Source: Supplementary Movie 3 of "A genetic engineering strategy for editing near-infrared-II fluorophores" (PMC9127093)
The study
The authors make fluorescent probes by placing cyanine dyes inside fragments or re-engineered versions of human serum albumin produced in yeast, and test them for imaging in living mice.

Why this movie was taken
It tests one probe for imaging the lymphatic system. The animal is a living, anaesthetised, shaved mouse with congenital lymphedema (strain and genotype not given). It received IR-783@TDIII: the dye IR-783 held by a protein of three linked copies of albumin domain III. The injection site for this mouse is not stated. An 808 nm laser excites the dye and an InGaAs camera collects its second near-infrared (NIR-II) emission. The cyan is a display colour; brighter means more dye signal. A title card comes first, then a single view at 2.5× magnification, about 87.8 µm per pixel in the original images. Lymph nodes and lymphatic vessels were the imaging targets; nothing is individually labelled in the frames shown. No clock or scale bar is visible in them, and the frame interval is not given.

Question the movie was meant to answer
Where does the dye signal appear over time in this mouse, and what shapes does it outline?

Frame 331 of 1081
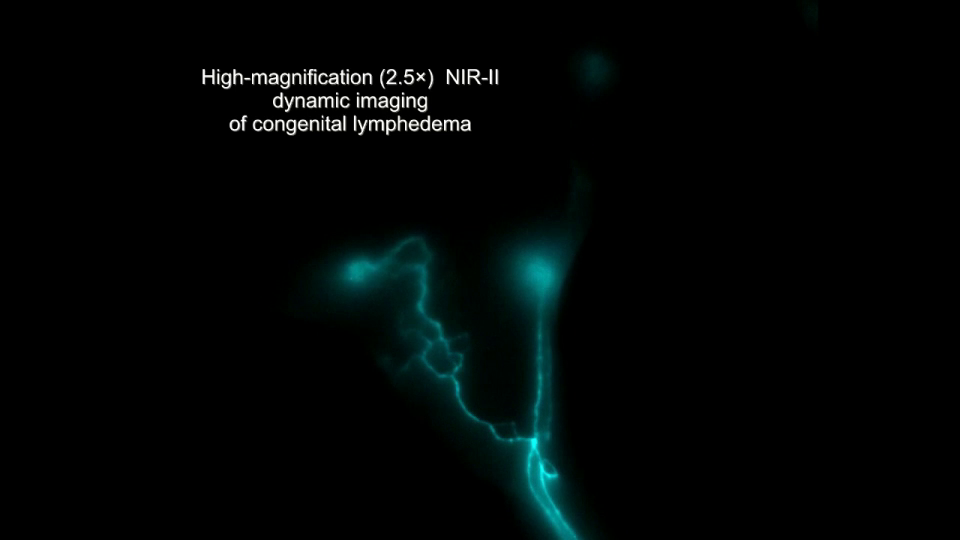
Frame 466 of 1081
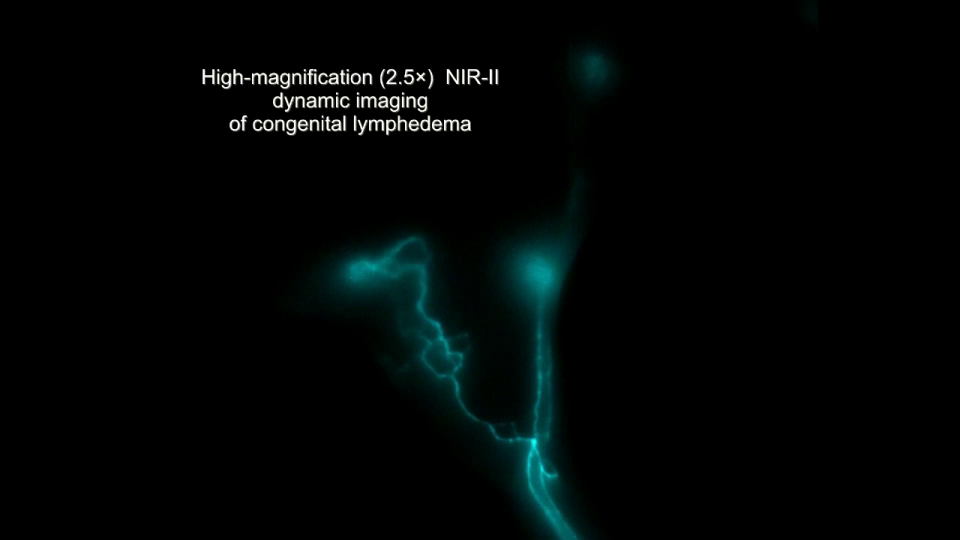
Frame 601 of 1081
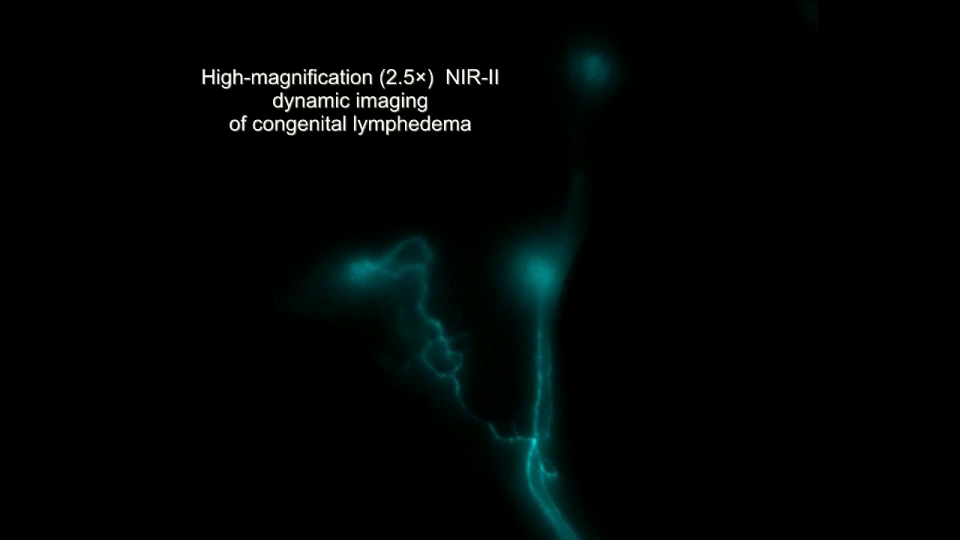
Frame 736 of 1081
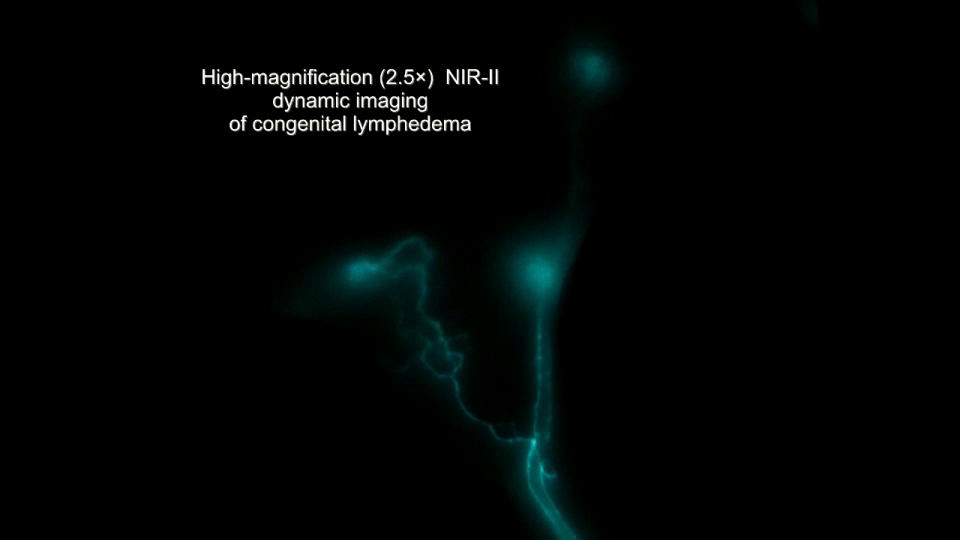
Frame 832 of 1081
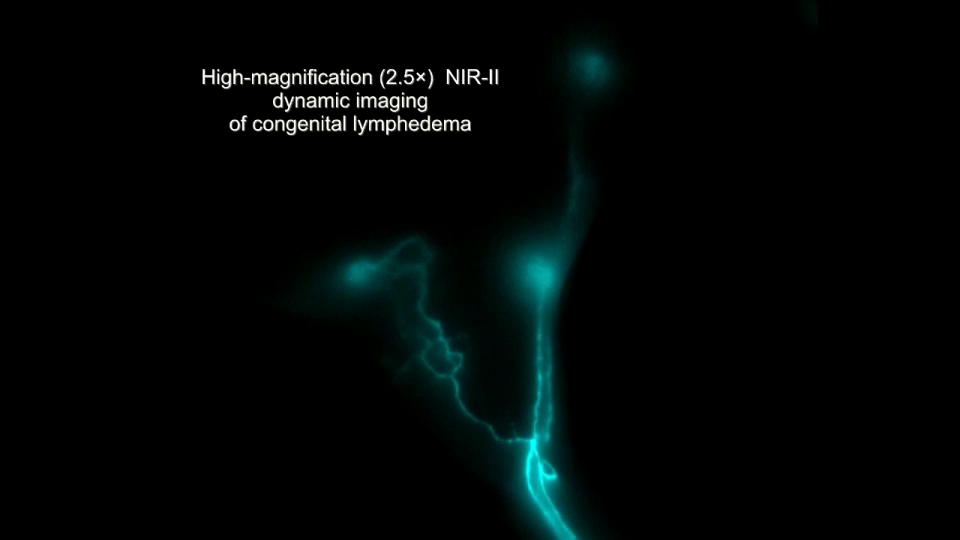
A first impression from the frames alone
Emptying in the side plexus repeats in an order that runs back toward the trunk, against the direction of dye filling. Several episodes share an order. The loop arms lose signal near 307-315, then the winding vessel by the ring near 325-331. The outer arm fades near 560, the vessel beyond the ring near 587, and the mesh-to-ring stretch by 601. The outer arm fades near 777 and the vessel beyond the ring near 800. Dye first filled these vessels outward from the trunk and did so again after the second surge. A contraction sequence travelling backward against net flow is possible, because lymphatic contraction waves can travel either way. It could reduce pumping efficiency, or it could mean the plexus normally drains toward the trunk and is being overfilled. Only about three sequences exist, and other emptyings (443, 615-625, 713) do not clearly fit, so coincidence is possible.

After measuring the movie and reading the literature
Lymph vessel dimming often runs backward, not always
In one mouse with inborn lymphedema, twisted lymph vessels repeatedly dim and refill as if squeezing; 14 of 31 measured dimmings ran back against the direction the dye came from, 8 ran the other way and 9 had no clear direction, so backward travel is real but is not a rule.

Whether vessel walls contract, which way lymph flows and whether a healthy mouse differs could not be tested: walls are unresolved, there is no clock, and this is one animal. A general backward order was tested and not supported.

Collecting lymphatics have muscle in their walls and squeeze lymph along in beats. A dye-filled vessel that dims locally and refills is probably beating. This movie shows such dimmings in the tortuous side route of a congenital-lymphedema mouse. The paper uses it only to show vessel shape.

I plotted brightness along the route from the trunk to the far bright spot. Dye filled outward, twice. After motion correction, 31 segment dimmings could be timed: 14 ran inward, 8 outward and 9 had no clear direction. That is not a significant inward majority. Order tests across eight segment pairs gave at best p=0.022 and none survived correction.

The part that holds is narrower. At the far-spot end, 4 of 5 dimmings travel inward and none outward (frames 182, 293, 600, 748). The first wave runs on to the end of the winding vessel and was missed by the reader; the second reaches the ring in order, though slopes within its middle segments are not distinguishable from zero. The other two stop at the arm base. Two of the four overlap image jerks above 1 px and one spans an encoder-like spike, but their directions survive registration.

Of the reader's three sequences, one (307-331) holds as an ordered wave. In 560-601 the order is true but the outer arm and winding vessel each empty outward. In 777-803 the arm runs inward and the winding vessel then empties outward.

The best explanation is ordinary phasic contraction from several start sites. Backward travel is not itself a sign of disease: in normal mice about 93% of popliteal contractions in vivo start downstream and travel backward, and the leg vessels here travel toward the foot in 8 of 13 dimmings. Rat vessels share the bias. Some plexus events fall close to trunk dimmings, so pressure coupling may contribute.

Backflow remains open. The lower arm brightens unusually before 3 of 4 larger emptyings, but the winding vessel does not exceed its null, and blocked outflow would look the same. Lost pumping efficiency is not shown.

What is left as possibly new is mixed direction and partial travel in a diseased side plexus, which resembles vessels lacking connexin 45. The paper's other movies cannot test it. A timed, magnified film of diseased and healthy limbs would.

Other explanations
1. Coincidence: for a general inward rule it cannot be excluded (14 in, 8 out, 9 flat of 31; no corrected order test significant). About 10% that even the 4 far-spot waves are chance; the 560-601 chain and the V part of 777-803 are probably separate events.
2. Motion, focus or encoding: about 5%. Directions survive registration and (b) has ≤0.1 px shift; against this, (a) and (c) overlap jerks above 1 px and (d) spans an encoder-like spike. Registration corrects only whole-region shifts, not local focus change.
3. True backflow toward the trunk as an added feature: about 20%. Before inward emptying the lower arm brightens 12-14% in 3 of 4 larger events (null 95% 8.5%) but only 5% in the fourth; V rises 4-6% in 3 of 6, below its 6.2% null, and not in the other 3. Blocked outflow looks the same, and wave direction is not flow direction.
4. Slugs of dye-poor lymph: about 10%; fits sloping bands, not starts in mid-vessel.
5. Pressure coupling to trunk or leg beats: about 10% as a contributor; near-coincident timings, untested statistically.
6. Plexus normally draining to the trunk and overfilled: about 7%; both fillings ran outward.

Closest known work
Nearest: PMC7600536 (opened): dye-filled popliteal collectors in normal mice in vivo, space-time maps; 92.6 ± 4.0% of contractions start downstream and travel backward; 7-8 mm/s in an ex vivo example; loss of muscle connexin 45 gives several switching start sites and truncated waves. Same: backward waves and method. Left as new: mixed direction and partial travel in a tortuous side plexus of one congenital-lymphedema mouse.
PMC12148206 (opened): rat mesenteric vessels ex vivo, retrograde bias, raised outflow pressure favours retrograde; cites 50:50 in rat mesentery in vivo.
PMC4149501 (opened): after popliteal node removal, collaterals to the inguinal node, and retrograde lymph flow in conducting vessels; surgical, about flow rather than wave onset.
PMC5935665 (opened): map of mouse hindlimb lymphatics and tortuous flow after surgery; anatomy.
PMC4785392 (opened): near-infrared contraction and valve imaging of the mouse flank vessel; no plexus in the passages read.
PMC10692214 (not opened, abstract opening): model of contraction timing.

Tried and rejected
First onset detector with a rolling baseline gave stray early onsets; replaced by half-fall between peak and trough. A general inward order was tested by census and order shuffles and not supported. Motion was tested by registration; directions of the named waves did not change, and only one event (upper arm 155) changed class, from flat to outward. Backflow from brightening before emptying: mixed. Absolute speed: no clock, and noise autocorrelation did not give the native pixel size. Backward order as a sign of disease: rejected, normal mouse vessels do it, and leg vessels here do it in 8 of 13 dimmings. Searches for retrograde waves in lymphedema plexuses found no direct match.

